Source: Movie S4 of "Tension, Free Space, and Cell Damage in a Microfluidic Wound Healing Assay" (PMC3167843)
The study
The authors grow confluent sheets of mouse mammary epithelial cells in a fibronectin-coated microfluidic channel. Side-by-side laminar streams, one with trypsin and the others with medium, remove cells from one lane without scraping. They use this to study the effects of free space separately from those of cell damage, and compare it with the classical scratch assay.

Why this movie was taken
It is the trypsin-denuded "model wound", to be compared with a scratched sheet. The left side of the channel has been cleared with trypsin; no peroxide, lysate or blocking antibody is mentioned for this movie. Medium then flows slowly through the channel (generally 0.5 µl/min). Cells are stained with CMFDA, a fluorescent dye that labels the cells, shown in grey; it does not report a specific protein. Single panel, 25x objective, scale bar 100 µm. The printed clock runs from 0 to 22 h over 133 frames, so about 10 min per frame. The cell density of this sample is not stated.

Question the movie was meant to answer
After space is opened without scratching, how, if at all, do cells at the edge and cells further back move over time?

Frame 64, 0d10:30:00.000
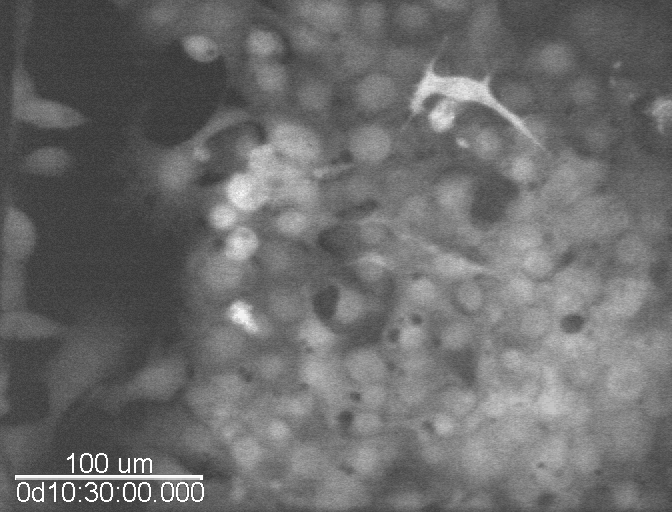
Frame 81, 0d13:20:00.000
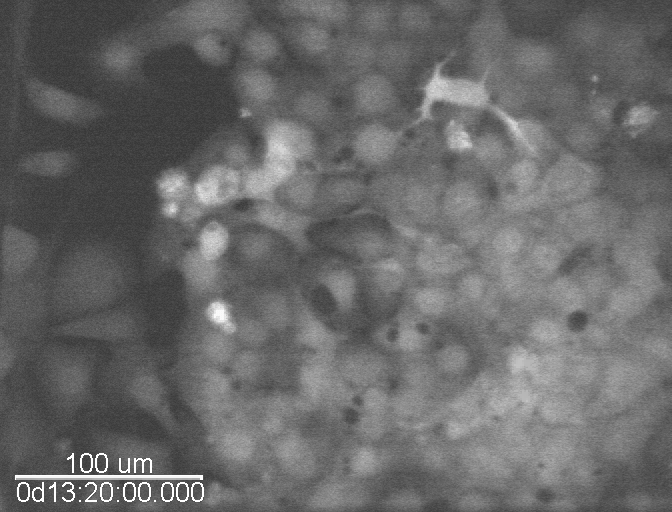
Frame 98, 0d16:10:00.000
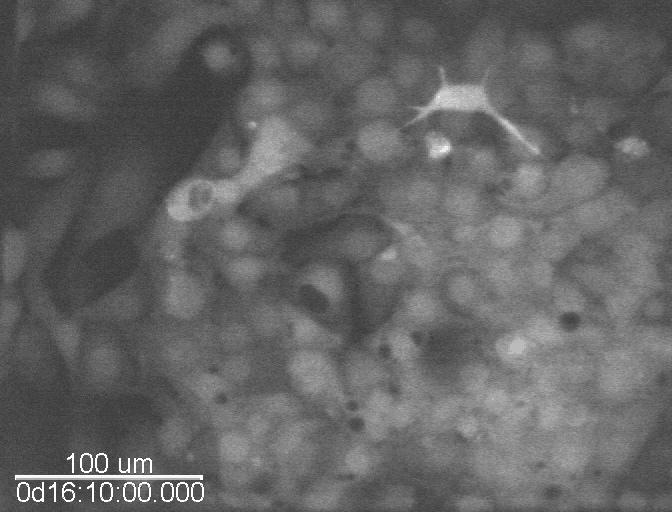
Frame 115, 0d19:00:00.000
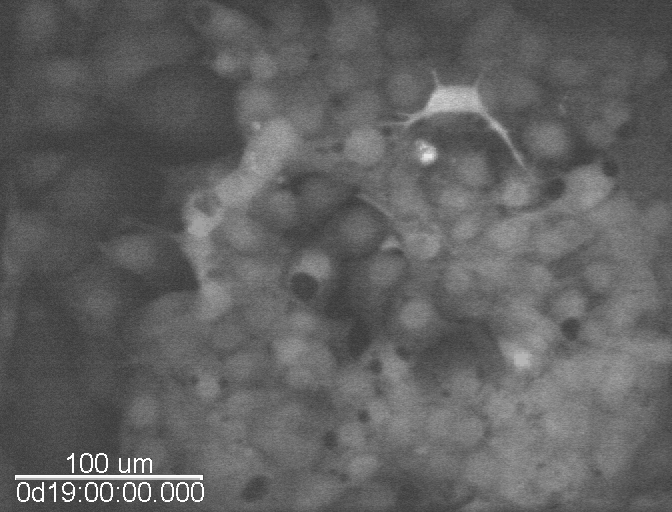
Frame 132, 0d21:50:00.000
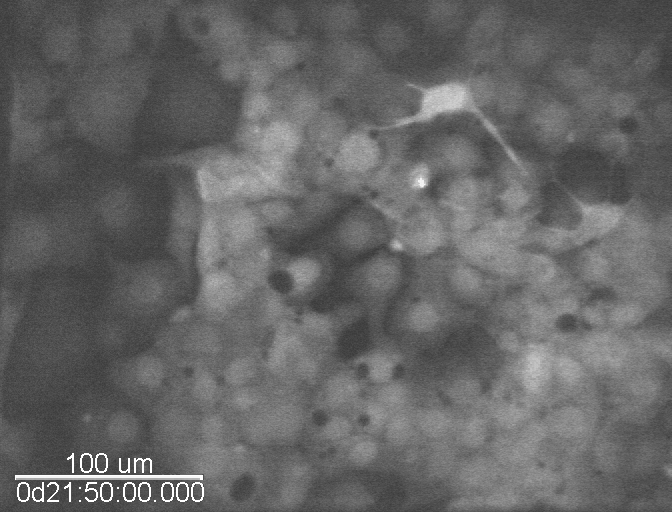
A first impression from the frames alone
Lane cells and sheet repeatedly touch, separate, and end with a straight, sharp border instead of merging. Seen: a lane cell reaches the middle rim by about 11 h 30 min, and a gap separates them by 12 h 50 min. Bridging at about 15 h 10 min also fails, with a concave edge by 19 h. After the gap refills, the marginal cells form an almost straight, bright, square-cornered border (frames 125-133) facing very thin lane cells, without visible intermixing in this stretch. Known: contact inhibition of locomotion can make colliding cells retract and turn away, and tensile actomyosin interfaces straighten boundaries. Inference: similar cells in two mechanical states (compact sheet and spread single cells) may behave like separate tissues, so filled space need not mean a rejoined epithelium. Two failures are few, and trypsin-weakened cadherins or different cell ages are simpler causes.

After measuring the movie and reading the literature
Wound-edge contacts open; one short border straightens
Beside an epithelial sheet whose neighbouring lane had been cleared, one loose cell apparently touched the edge and withdrew, and one short stretch of edge was straight for roughly half an hour, but the gaps largely refilled and at least one lane cell came from the sheet, so the movie does not show two separate tissues.

Whether the cleared lane and the sheet behave as two tissues cannot be tested here: no junction or cytoskeletal marker was imaged, and there is no replicate or within-sheet control. What can be checked is the movement.

Loose cells spread into the lane, and at least one left the sheet's own lower edge at about 2.5-4 h. Lane and sheet therefore hold the same cells, and not two cleanly separate populations.

One of the two named contacts is a withdrawal. A faint lamella seems to join lane cell and rim at about 11.5-12 h; glow from the close neighbours may add to that link. Over the next hour it thins, and at 12 h 50 min the space is bare. The lane cell moves back about 23 um and the rim about 5 um, with both taking their largest step in the same ten minutes. Contact inhibition of locomotion and a stretched lamella letting go both fit, and one event cannot separate them. A marginal cell nearby collapsed about half an hour earlier, a possible but untested trigger. The hole against the rim closes in about two hours.

The other named contact is not a retraction. The broad cell slides along the edge and settles farther up, while a smaller neighbour keeps its place at the rim. The concave edge at 19 h closes by about 20 h. Part of the rim had moved back about 27 um, but the stretch as a whole did not, so retraction of the sheet is at most a local cause.

The straight border is real but brief. Over about 54 um, three ways of tracing it agree on a straight line only at 21 h 10 and 21 h 30; the most favourable one extends this to about 50 minutes, and another contradicts it for the first frames. Focus and drift do not explain it. It coincides with a compact patch of two or three bright marginal cells and a narrow lane cell pressed against them; neighbouring edges are irregular. Uneven dye adds to its sharpness. The movie ends at 22 h, so later merging is unknown.

None of four other movies shows such a border, but only S10 is comparable, and its contacts were presumably weakened.

The text, captions and opened figures (4, 6, 7) of the source paper do not analyse these contacts. Unmixed straight boundaries between identical colliding monolayers are already published, as is withdrawal of spread cells from an epithelium of another type. I read this as ordinary contact dynamics beside a dense sheet; separate-tissue behaviour is not excluded but has little support.

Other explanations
1. Contact inhibition of locomotion in event 1 (0.4 as part-cause). For: withdrawal after about 1 h of apparent contact. Against: n=1 of 2 named contacts; another lane cell stays at the rim; glow could mimic part of the contact.
2. Tissue-like separation with a tensile boundary (0.05). For: straight edge at f128-130, little intermixing. Against: 1 stretch, roughly half an hour firm; irregular elsewhere; lane cells partly sheet-derived; 0 of 1 comparable movie.
3. Local death disturbing the contact (0.15). A bright edge cell about 50-60 um from the hole centre (by eye) collapses at f74-75 and fragments by f86, about half an hour before the hole. Timing only, n=1.
4. Retraction of a dense sheet (0.3 as part-cause of the concave edge). For: local 27 um retreat; the paper reports retrograde movement at high density. Against: mean edge of the stretch does not retreat; density unstated.
5. Trypsin-weakened adhesion: untested here; the paper's Fig S1 caption reports E-cadherin intact after cleavage and argues surface proteins recycle.
6. Artefact: drift and focus jump are excluded for the border frames and drift for the hole. Uneven dye between cells adds to the border's contrast, and glow may add to the event-1 contact.

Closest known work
Nearest opened: PMC9276766 (passages). Colliding same-type MDCK sheets do not mix and can form a straight boundary; denser tissue displaces less dense. Same: identical cells, unmixed interface, density mismatch. Differs: large colour-labelled sheets and sustained boundaries; here a few loose cells, one 54 um stretch, under an hour.
PMC6589087 (opened in part): HT1080 cells withdraw from HaCaT epithelial cells through EphB2/ERK and sort; fibroblasts do not. Same: a spread cell withdraws from an epithelium. Differs: two cell types.
PMC4552721 (search abstract only): cadherin switch and repulsion in neural crest; a lead.
PMC3167843 (source, opened): retrograde movement at high density; no contact analysis.
Left as new: only this single unreplicated instance in one mammary line.

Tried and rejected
Row-by-row contact fraction: discarded, it reported full contact at f78-84 where the hole is plainly visible. Raw rim x in a check at f94-100 merges lane cell and sheet; not used. Bare-area values before f78 include open lane; not used as hole size. Gradient-based straightness at f80-125 switches between nuclei and edges; threshold traces were added and disagree with each other at f125-127 and f129. A focus jump as cause of the border was tested and rejected. Lane-cell origin and contacts were followed by eye, not by automated tracking.

